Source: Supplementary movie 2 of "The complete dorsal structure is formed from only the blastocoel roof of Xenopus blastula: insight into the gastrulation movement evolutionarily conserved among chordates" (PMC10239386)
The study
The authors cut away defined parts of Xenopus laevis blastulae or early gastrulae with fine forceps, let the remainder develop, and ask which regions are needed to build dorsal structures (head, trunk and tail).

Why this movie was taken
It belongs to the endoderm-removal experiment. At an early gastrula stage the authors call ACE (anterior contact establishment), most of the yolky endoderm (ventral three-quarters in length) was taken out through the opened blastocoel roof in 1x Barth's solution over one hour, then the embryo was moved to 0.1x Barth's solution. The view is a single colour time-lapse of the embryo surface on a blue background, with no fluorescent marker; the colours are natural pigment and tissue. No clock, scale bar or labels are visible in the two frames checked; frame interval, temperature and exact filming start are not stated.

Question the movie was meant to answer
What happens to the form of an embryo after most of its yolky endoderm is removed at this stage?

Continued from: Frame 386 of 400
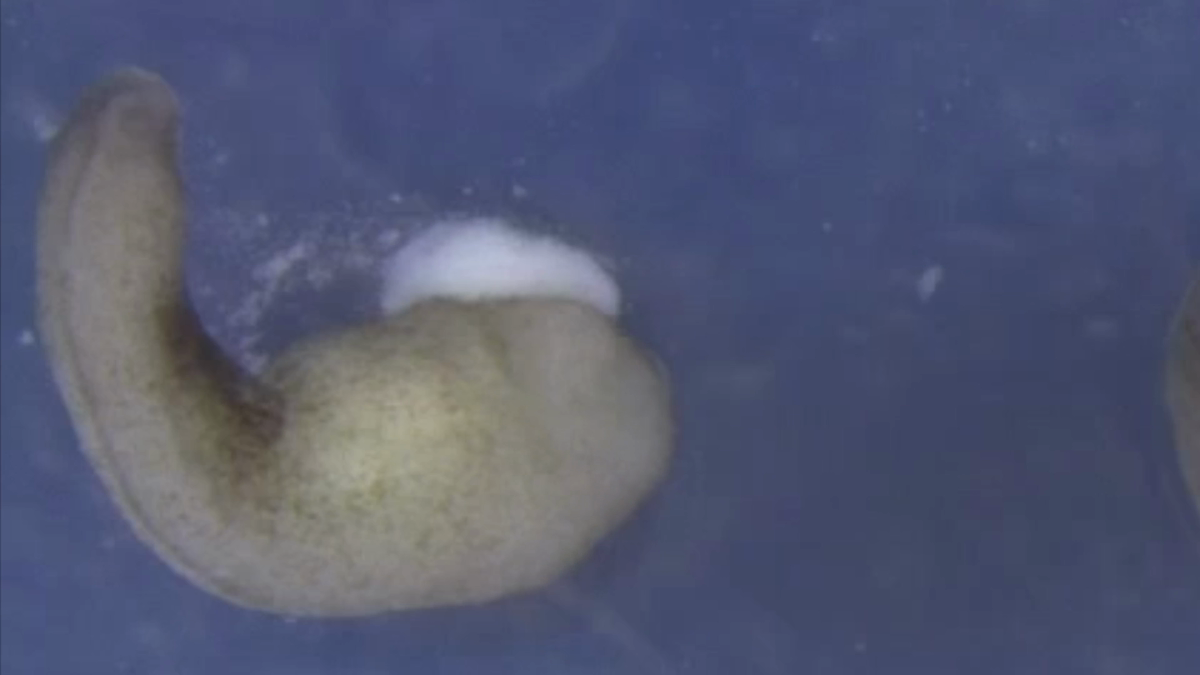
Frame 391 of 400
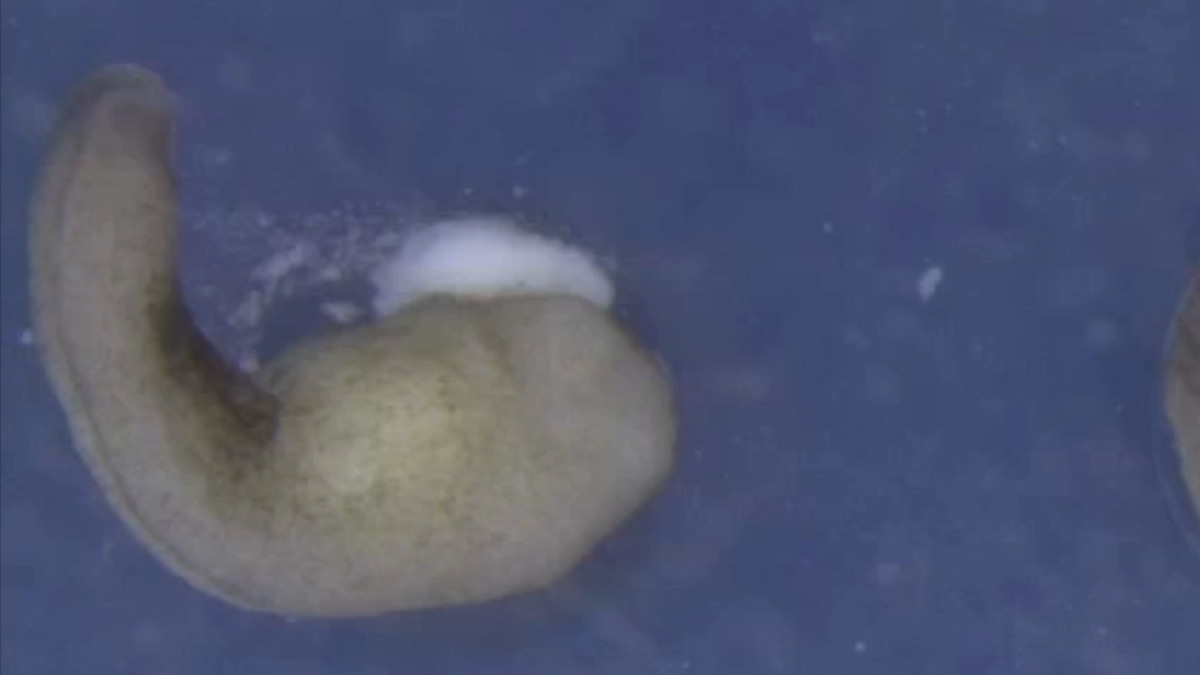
The embryo continues to straighten very slowly, with its posterior arm and far lobe moving apart by only one or two percent of its overall span while the dish particles stay fixed. The arm shifts outward without visibly slimming, so this is mostly opening of the bend, which fits a stiffening axis, though slight tipping is possible. The shift comes late, after a pause, and is smaller than the last one. No clear return follows within the interval, so nothing here adds to the evidence for muscle twitching.

The exposed whitish mass shifts slightly toward the arm along both its edges, as if it is sliding or tilting rather than being covered by ectoderm. A compact clump again becomes distinct among the loose material beside it, as similar clumps did before. This is consistent with continued shedding of poorly cohesive deep cells, but a settled fragment could have drifted into view. The opening remains unsealed. The line along the convex edge persists, and neural tube closure is still unresolved.

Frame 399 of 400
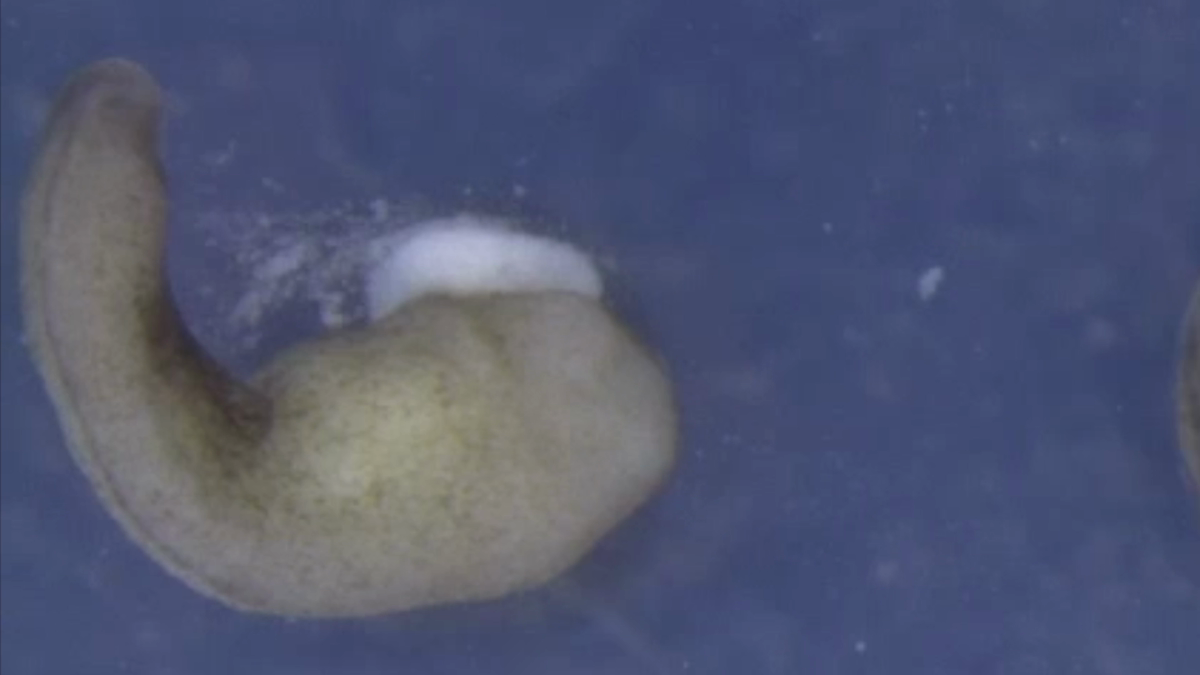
The posterior arm moves in small jerks, and the loose deep cells beside the exposed mass keep being rearranged. The arm first shifts slightly back toward the far lobe, then swings outward several times further and holds, without slimming, while the far lobe and dish particles barely move. The reversal is small, but it joins the earlier out-and-back swing in suggesting weak muscle twitches on top of the slow straightening; slight tipping remains possible.

The whitish mass slides a little more toward the arm without visible ectodermal covering. The compact clump I noted earlier breaks up or drifts off, and fragments appear near the arm's tip and then shift, so it was loose material rather than a lasting structure. Such rearrangement has been growing for some time and is now at its strongest. Multiciliated epidermal cells could drive the flow, as they do in intact tailbud embryos, but cilia are unresolved, and the jerking arm or other currents could also stir the fragments.

The movie nearly ends with a curved, tail-like axis formed despite the endoderm loss; the far end is blunt, with no identifiable head, and the opening is unsealed.

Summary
A *Xenopus* gastrula builds its axis largely with its outer and marginal tissues. Marginal-zone mesoderm constricts the blastopore, then it and the overlying neural tissue narrow and lengthen by convergent extension. No clock is shown and the frame interval is unknown, so times are frame numbers.

The marginal zone narrowed the presumed blastopore over frames 1–46, until rolling and overhanging tissue hid it; complete closure was never seen. The embryo became lobed by about 76, and lengthened clearly over 76–141, with a quick turn at 106–111. A pigmented crease on the presumed ventral side came into view and sharpened over 141–209, partly by rolling and partly as the axis bent a body with little yolk.

Paired rims, probably neural folds, appeared near the posterior tip by 279. The arm swung up over 279–299 while the rims drew together. It then slimmed and the bend opened over 301–399. By the end, the convex edge was nearly twice as long as half the starting outline. The arm made a quick out-and-back swing at 376–381, probably a muscle twitch, with smaller jerks later. Whitish deep tissue stayed uncovered; loose cells gathered beside it from about 341 onward.

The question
After losing most of its yolky endoderm, this embryo still changes from a sphere into a curved body with a slender, tail-like posterior arm, a probable dorsal midline and perhaps working muscle. Frames 1, 111, 209, 301 and 399 show the sequence. Most of the yolky mass therefore seems unnecessary, after ACE, for posterior extension. The form is not normal: the body bends deeply toward its presumed ventral side, its anterior is blunt, and deep tissue remains exposed.

The movie answers partly. It shows outer form clearly, but not notochord, somites, brain, neural tube closure or how much endoderm remained. It is one embryo, without a usable control in view. In the paper's first movie, a neighbour still in its envelope, apparently unoperated, develops neural folds, a dark cement gland and an eye. None is identifiable at this embryo's blunt end, although the view may hide them.

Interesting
1. The bend tightens around a persistent pigmented crease, then opens as the arm slims (frames 171–209, 351–399). Skin specks move past the crease's deepest part (189–209), so it behaves as a bend in the wall. Yolk loss may leave the ventral wall easily folded until a stiffening notochord straightens it. Yet the enveloped neighbour in the first movie also folds ventrally while elongating, so yolk loss is not the only possible cause. I am moderately sure of the mechanics, less of the notochord. Notochord staining and ablation, or refilling the cavity, would test this.

2. The exposed mass stays uncovered and loose cells gather beside it (301, 351–399). It is probably yolky deep tissue: such tissue left bare in the first movie's operated embryo also sheds clumps. Ectoderm may fail to close the wound. Alternatively, the cut may simply have cost the embryo its belly skin: removing the *Xenopus* blastocoel roof at ACE left complete heads but no ventral epidermis (PMC4402005). I am fairly sure of shedding, less of cell identity. Endoderm lineage labelling, a viability dye and an opened-roof control with the yolk left in would help.

3. The arm jerks out and back (376–381, 391–396) while the dish particles stay still, and fragments beside the body are rearranged more and more from about 341. The first suggests spontaneous muscle twitches; the second could be flow from multiciliated epidermis or stirring by the arm. I am fairly sure that the arm reversed, but unsure of either cause. High-speed imaging with tracer beads, a muscle blocker and acetylated-tubulin staining would decide.

